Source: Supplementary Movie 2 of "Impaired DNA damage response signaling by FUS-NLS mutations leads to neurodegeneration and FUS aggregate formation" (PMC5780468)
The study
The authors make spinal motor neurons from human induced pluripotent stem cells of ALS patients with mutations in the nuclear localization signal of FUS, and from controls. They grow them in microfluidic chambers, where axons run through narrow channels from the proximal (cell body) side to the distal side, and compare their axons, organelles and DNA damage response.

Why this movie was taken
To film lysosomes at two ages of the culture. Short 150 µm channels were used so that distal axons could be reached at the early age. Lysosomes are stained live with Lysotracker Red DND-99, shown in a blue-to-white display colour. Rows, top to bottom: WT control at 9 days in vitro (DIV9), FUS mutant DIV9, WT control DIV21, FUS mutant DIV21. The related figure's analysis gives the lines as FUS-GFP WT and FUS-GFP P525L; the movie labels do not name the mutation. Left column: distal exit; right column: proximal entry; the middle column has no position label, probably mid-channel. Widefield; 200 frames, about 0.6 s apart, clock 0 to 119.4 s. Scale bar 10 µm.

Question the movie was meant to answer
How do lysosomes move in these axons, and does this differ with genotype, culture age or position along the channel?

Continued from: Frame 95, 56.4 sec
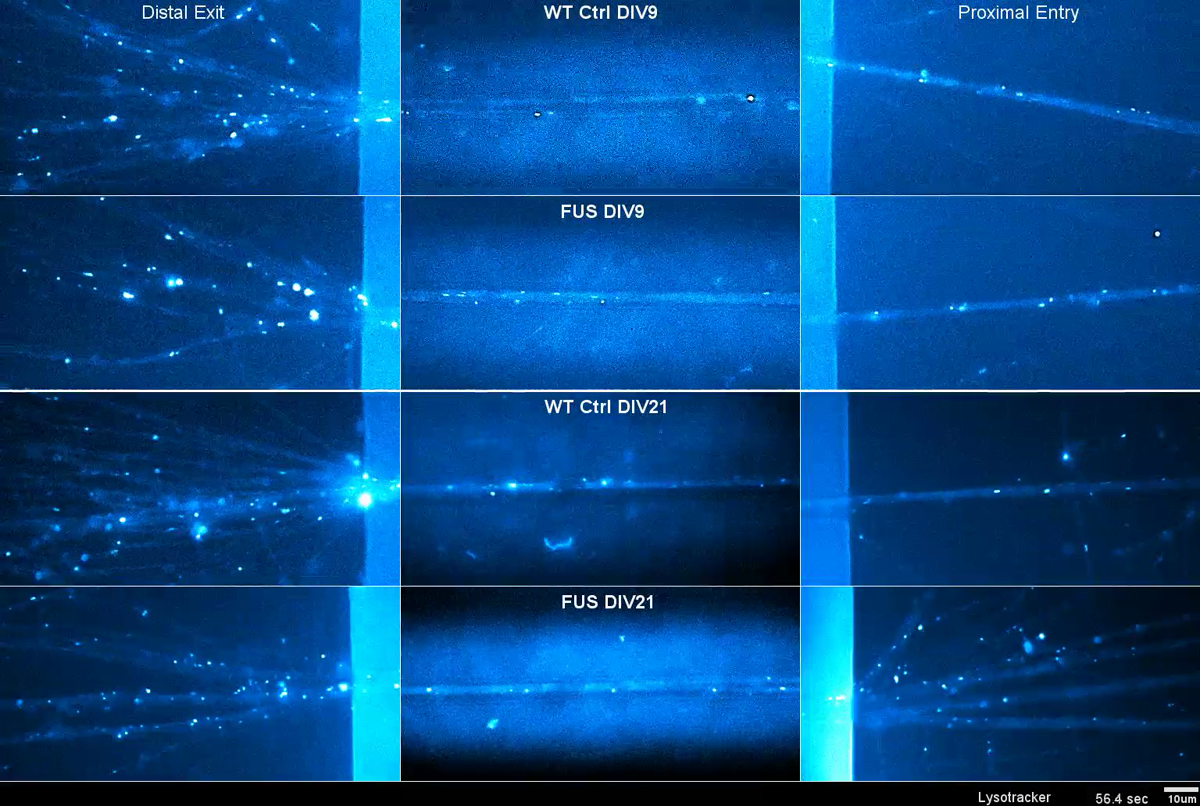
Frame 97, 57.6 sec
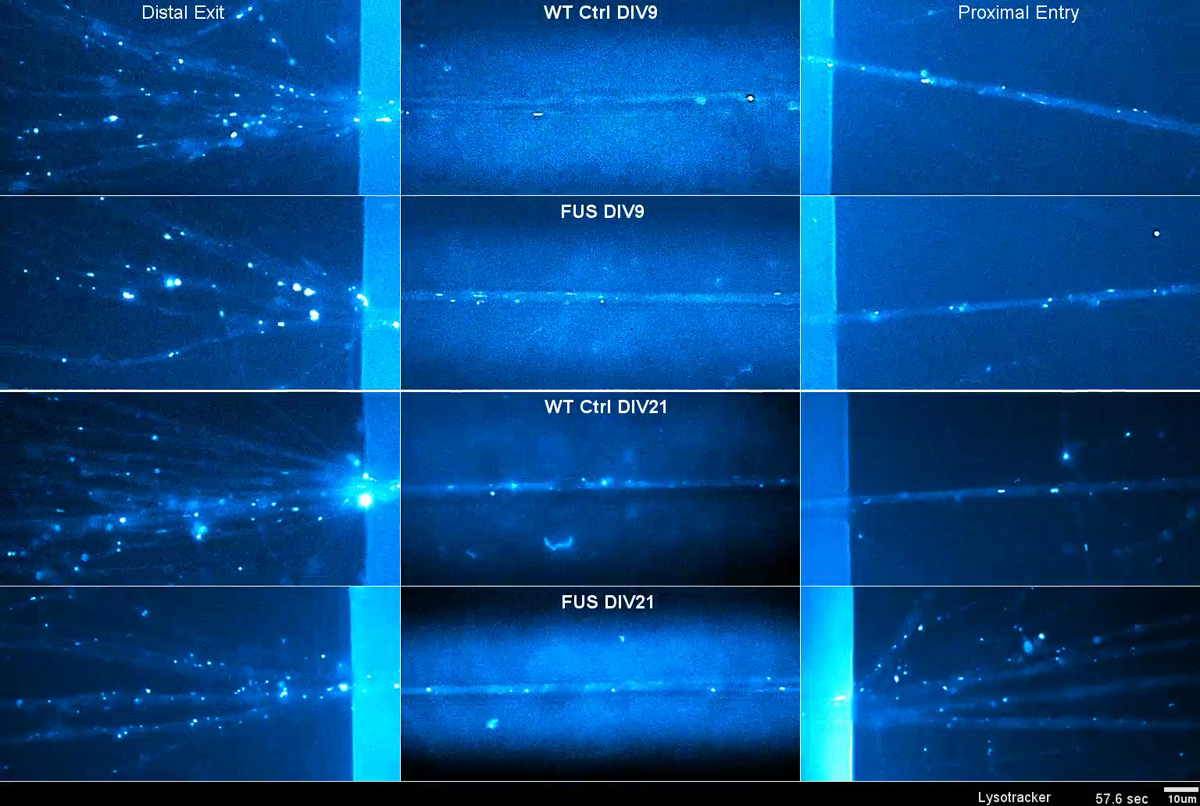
In the young mutant axons, lysosomes run in both directions at once, probably on kinesin and dynein. In the DIV9 mutant's channel, several puncta keep stepping somaward by about 2 to 5 µm in 1.2 s, while the one nearest the exit moves about 2 µm distally. Organelles along the other edge stay put. Opposed headings and fixed neighbours rule out a sliding axon. The steps join those of the previous frames into continuous paths, so the speeds of roughly 2 to 4 µm/s are probably real.

At the DIV21 control's entry, two organelles stretch along the axon and advance somaward by about 1 and 2 µm. Smaller puncta on the same axon do not move, so these two are being carried. The organelle in the oblique neurite there slows toward the end of its run. In the DIV9 control's channel, the lower-strand organelle only lengthens.

The DIV21 mutant's bright channel organelles stay, and its distal puncta remain about 98% in place, while roughly a quarter of the DIV21 control's shift. With the same pattern seen since the start, this is no longer likely to be a pause: the mutant's distal organelles are immobile.

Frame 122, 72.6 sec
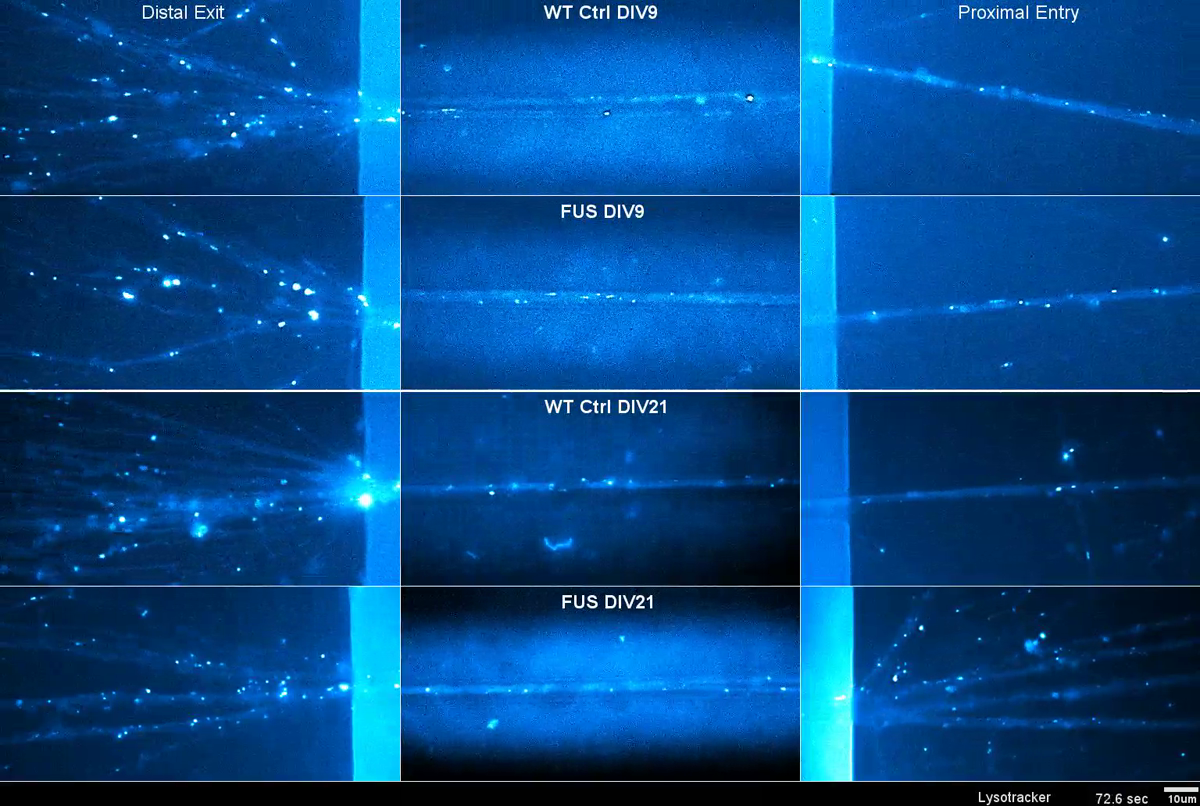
In the young axons, lysosomes keep making long runs toward the soma, and long pauses account for much of their apparent stillness. In the DIV9 control's channel, the lower-strand organelle stays within a few micrometres for about 10 s, then runs about 18 µm somaward in under 4 s and stops. It can be followed without a break at nearly 5 µm/s, at the upper end for dynein cargo. In the DIV9 mutant's channel, bright puncta leave the exit side and several run somaward past parked neighbours.

At DIV21, the control's channel keeps its bright organelles, but a faint one covers about 25 µm somaward at under 2 µm/s. In the mutant's channel at least four stay, one bright organelle near the entry advances about 5 µm, and a faint one moves about 13 µm distally. Its distal axons again barely change, about four in five puncta staying against half in the other panels.

At the DIV21 control's entry, the organelle in the oblique neurite turns round and returns to the bright body it came from. Reversal along one line means motors, not drift. The DIV9 mutant's isolated punctum moves about 3 µm on its own line.

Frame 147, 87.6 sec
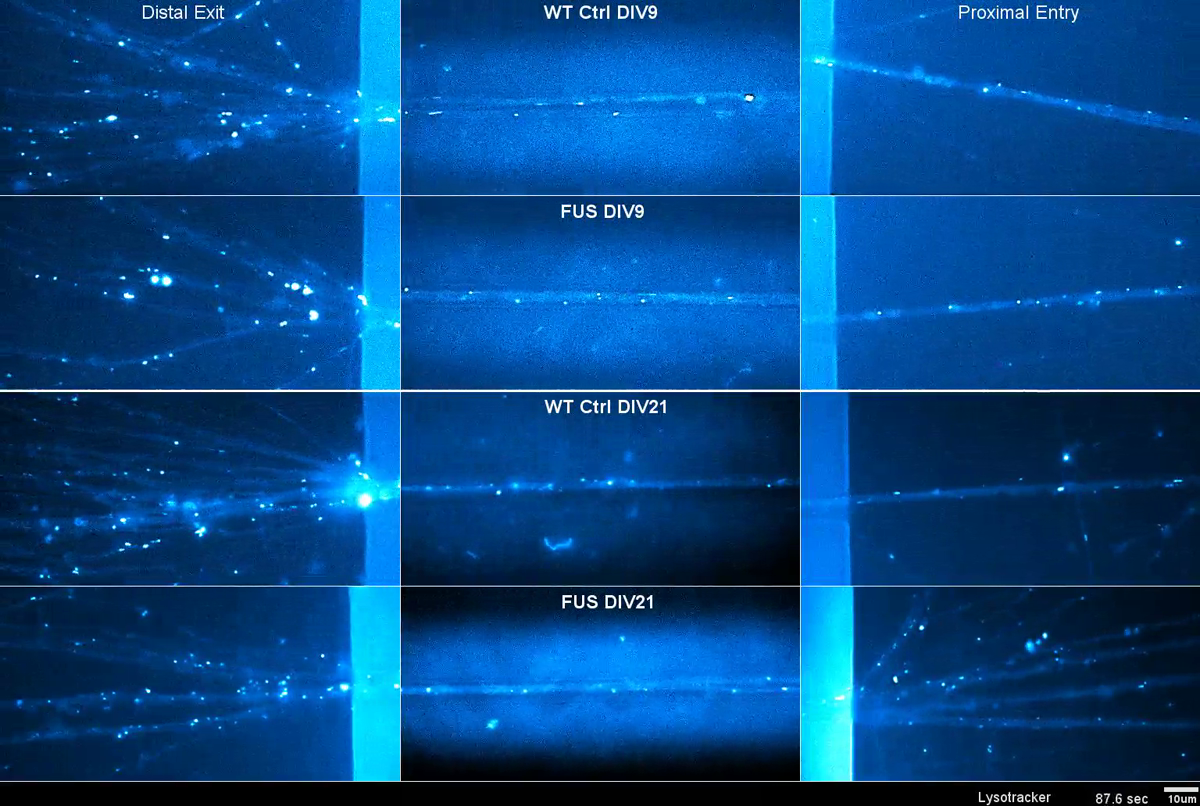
In the young mutant axons, acidic organelles keep passing through while one newcomer stalls. The DIV9 mutant's mid-channel group largely disperses somaward, and a punctum that appears at the channel's distal end within a few seconds then stays about 12 s. In the DIV9 control, new organelles spread along both strands.

Not all the DIV9 mutant's large distal organelles are parked. A bright pair creeps about 3–4 µm away from the exit, roughly 0.2–0.3 µm/s, while large neighbours stay fixed. Slow kinesin transport or tugging by the axon are possible.

At DIV21, one organelle enters the control's channel from the exit and moves about 8 µm somaward in some 5 s before stopping, as dynein cargo could. The mutant's bright channel organelles change little, while a faint one moves about 8 µm distally and then turns back. The sharper contrast is distal: nearly 90% of the mutant's distal puncta keep their places, against about 30 to 40% in the other three panels, and long somaward runs continue at its entry.

The DIV9 mutant's isolated punctum advances about 4 µm along its old line, again after a pause, as motor-driven cargo would.

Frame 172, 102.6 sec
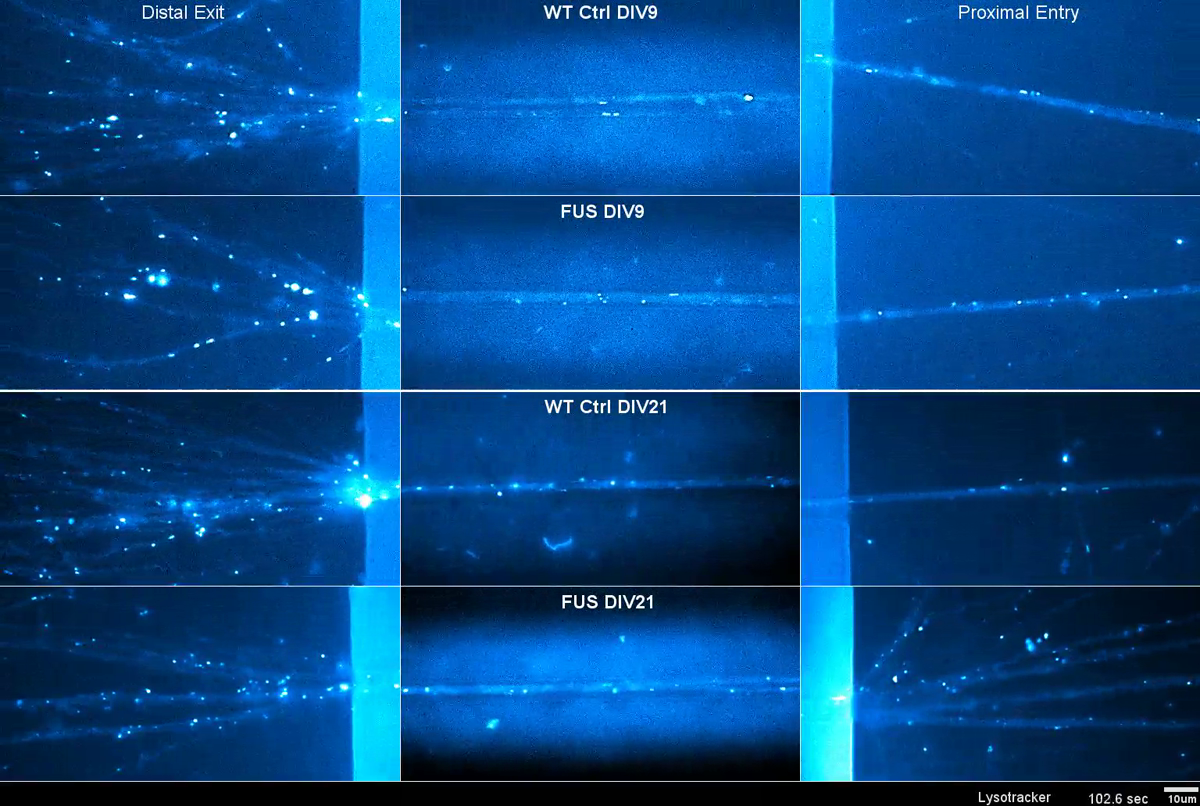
The young axons keep sending lysosomes somaward past parked ones, while the brightest organelles in the older channels of both genotypes are mostly stationary. In the DIV9 control's lower strand, one organelle enters near the exit and runs about 55 µm somaward in some 12 s, so the distal stretch empties and puncta collect mid-channel. In the DIV9 mutant's channel, one travels about 60 µm somaward past several that hold still. The newcomer at its distal end has now stayed about 27 s, wandering by up to about 3 µm, so it is tethered or in a very long pause.

At DIV21, the control channel's brightest organelles hold position or creep about 1 µm, with smaller puncta rearranging around them. The mutant's main channel organelles also stay, so in mid-channel age matters more than genotype. In the distal axons genotype matters most: over 90% of the mutant's puncta stay, while only about 35 to 40% do in the DIV21 control and both DIV9 panels. At the mutant's entry, a group finishes a run of about 75 µm toward the soma.

The DIV9 mutant's isolated punctum barely moves, another pause.

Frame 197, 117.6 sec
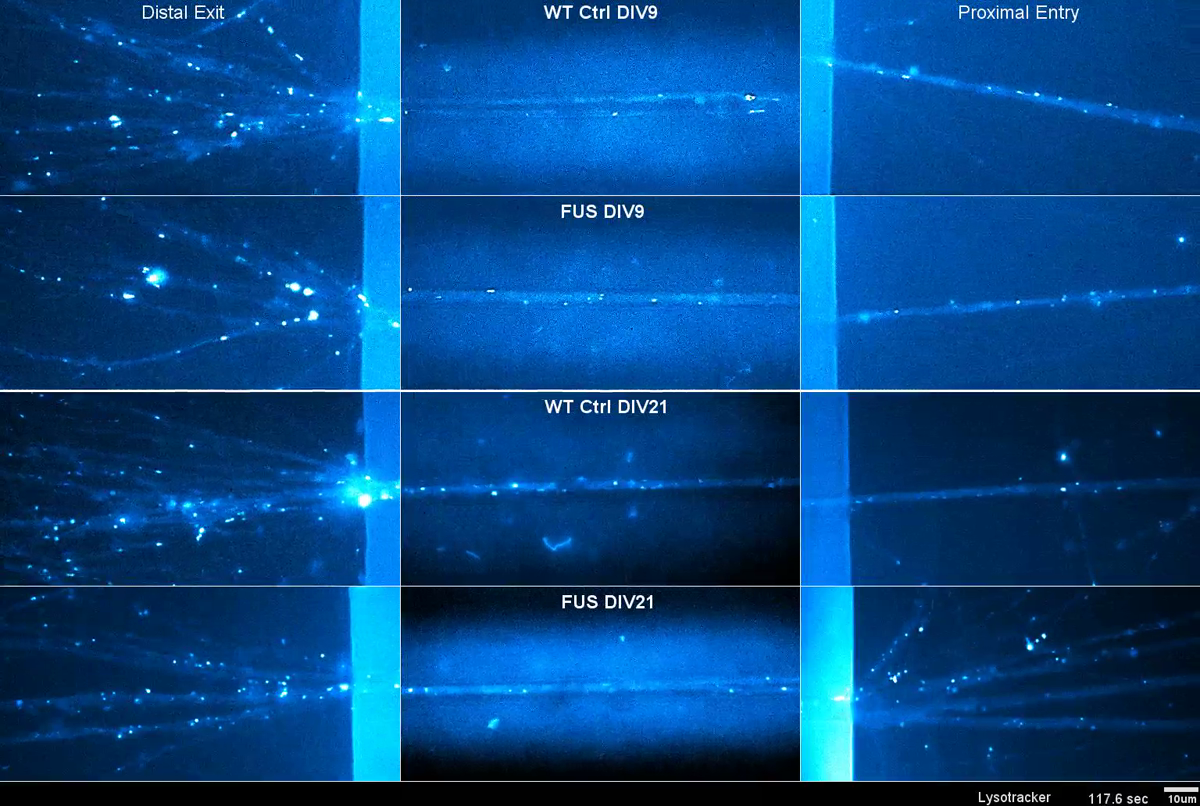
Lysosomes in the young axons keep changing places around parked neighbours. In the DIV9 control's channel, organelles leave the mid-channel group on tracks of about 20 to 25 µm toward the soma, and a bright elongated signal now lies in the lower strand toward the entry, one fast organelle or two close together. In the DIV9 mutant's channel, new puncta occupy other sites, including a stretched one that has been running somaward from near the exit. Two mid-channel organelles hold still, and the newcomer at the distal end moves about 2 µm.

The mutant's large distal pair now looks like one bright body, but this is not evident fusion. One member blurs and widens, as if leaving focus, and then lies partly behind the sharp one, and a small organelle meets the sharp one and becomes part of the same outline.

At DIV21, the brightest channel organelles of both genotypes hold position while fainter ones move, including two in the mutant that run distally. Its distal axons stay about 85% in place, with a rare organelle creeping at about 0.3 µm/s, whereas half or more of the puncta in the other distal panels are replaced. The DIV9 mutant's isolated punctum is paused.

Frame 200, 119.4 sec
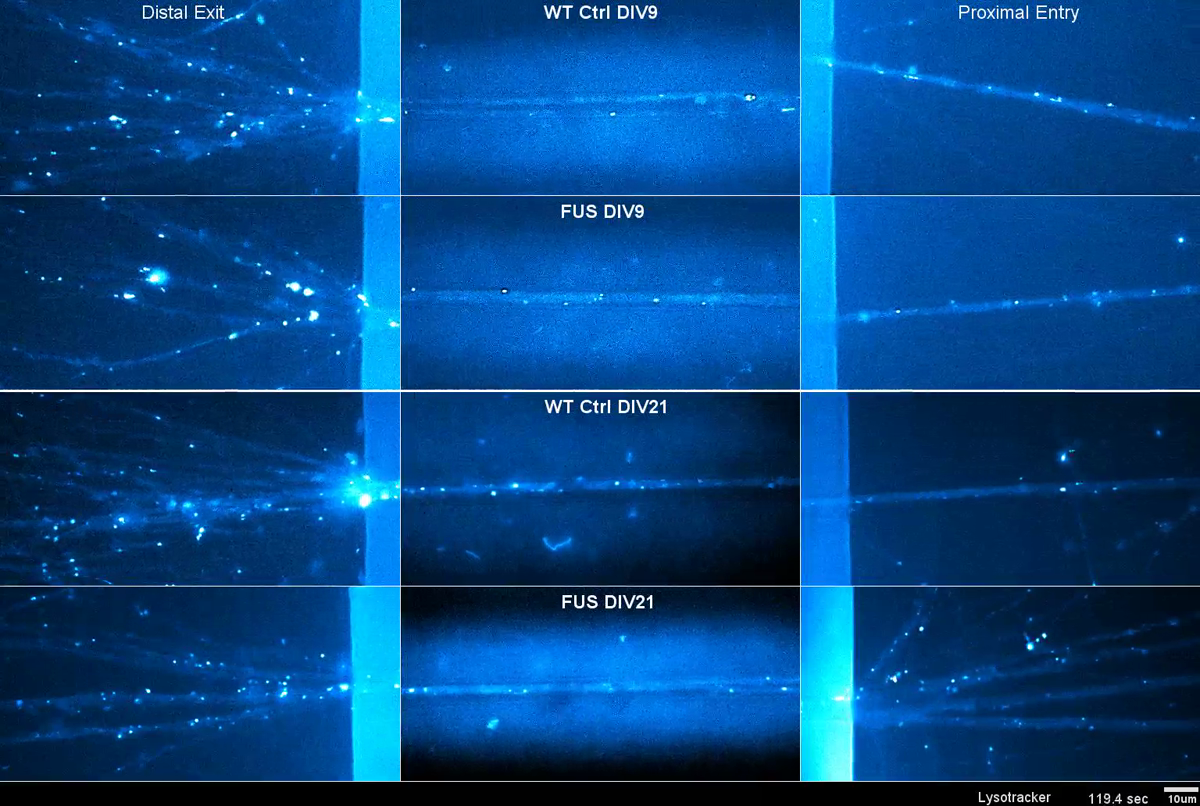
In the young axons of both genotypes, lysosomes are making fast runs toward the soma, probably pulled by dynein along microtubules. In the DIV9 mutant's channel, the stretched organelle near the exit advances about 4 µm in 1.8 s on one heading. It is alternately compact and elongated, as a brief slow phase followed by a burst would look. In the DIV9 control, the elongated signal in the lower strand advances about 9 µm while the bright body above it and an organelle behind it stay put, so drift cannot explain this. These runs average about 2 and 5 µm/s, within the 0.25 to 5 µm/s seen for retrograde endosomes in other axons [PMC4674899].

At DIV21, most channel organelles of both genotypes stay within about 1 µm. In the distal axons, about a quarter to a third of the puncta in the DIV21 control and both DIV9 panels leave their places in these 1.8 s, and almost none in the DIV21 mutant does.

The movie ends with two differences: fewer bright movers in the channel at DIV21 in both genotypes, and a near standstill confined to the distal axons of the DIV21 mutant, whose entry still exchanges organelles.

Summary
Acidic organelles in human motor axons form two pools: movers, probably driven by dynein and kinesin along microtubules, and parked organelles they pass. Most traceable runs head somaward and alternate with pauses of seconds, as in the DIV9 control, where one organelle covers about 22 µm, 9 µm and 18 µm in bursts between 22 and 72 s. Some head distally, including in the DIV21 control's channel at 26–36 s. Both DIV9 cultures and the DIV21 control exchange distal organelles from the first frames: over each 15 s only about 30 to 55% keep their places. In the DIV21 mutant's distal axons 82 to 96% do, from 0 to 119.4 s, apart from rare creepers at 0.2–0.3 µm/s. Its entry still carries long runs, one of about 75 µm at 50–103 s. Lysotracker labels puncta in all panels, so acidification and organelle supply persist where motility is lost.

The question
Answered for these fields. Mutant FUS spares lysosome motility at DIV9: tracks longer than 5 µm in the distal panels number 36, against 44 in the DIV9 control. At DIV21 the control has 49 and the mutant one, while the mutant's entry has 31. The defect is therefore age-dependent, mutant-specific and distal. The channel is intermediate: bright organelles are largely parked at DIV21 in both genotypes, while faint ones still run, over longer stretches in the control but also in the mutant. One field per condition is shown and axon numbers differ. A companion movie from the same study shows the same pattern, with distal lysosomes parked in FUS axons and moving in control and gene-corrected ones. Transport also declines with age in other FUS-ALS motor neurons [PMC5636840]. The movie does not show the cause; P525L FUS does not itself slow kinesin-1 in vitro [PMC7957795].

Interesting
Loss in the distal axon only: the DIV21 mutant's distal organelles stand still while those at the entry run. Damaged distal microtubules, low ATP or failing motor recruitment could each do this. Sure of the contrast, not the cause. Test with microtubule plus-end, ATP and dynein–dynactin imaging along one axon in isogenic lines.

Fast bursts: DIV9 runs reach about 5 µm/s on continuous tracks, the top of the range reported for retrograde endosomes [PMC4674899]. Several dyneins on a light cargo could explain this. Fairly sure of the runs; the speeds rely on the scale bar and clock. Test with faster imaging and dynein inhibition.

Large organelles in DIV9 mutant distal axons: a bright pair creeps from the exit by 87.6 s and looks like one body by 117.6 s, but one member blurs and overlaps the other. Sure of the creep; fusion is not shown. Test with LAMP1, a protease-activity probe and confocal stacks.

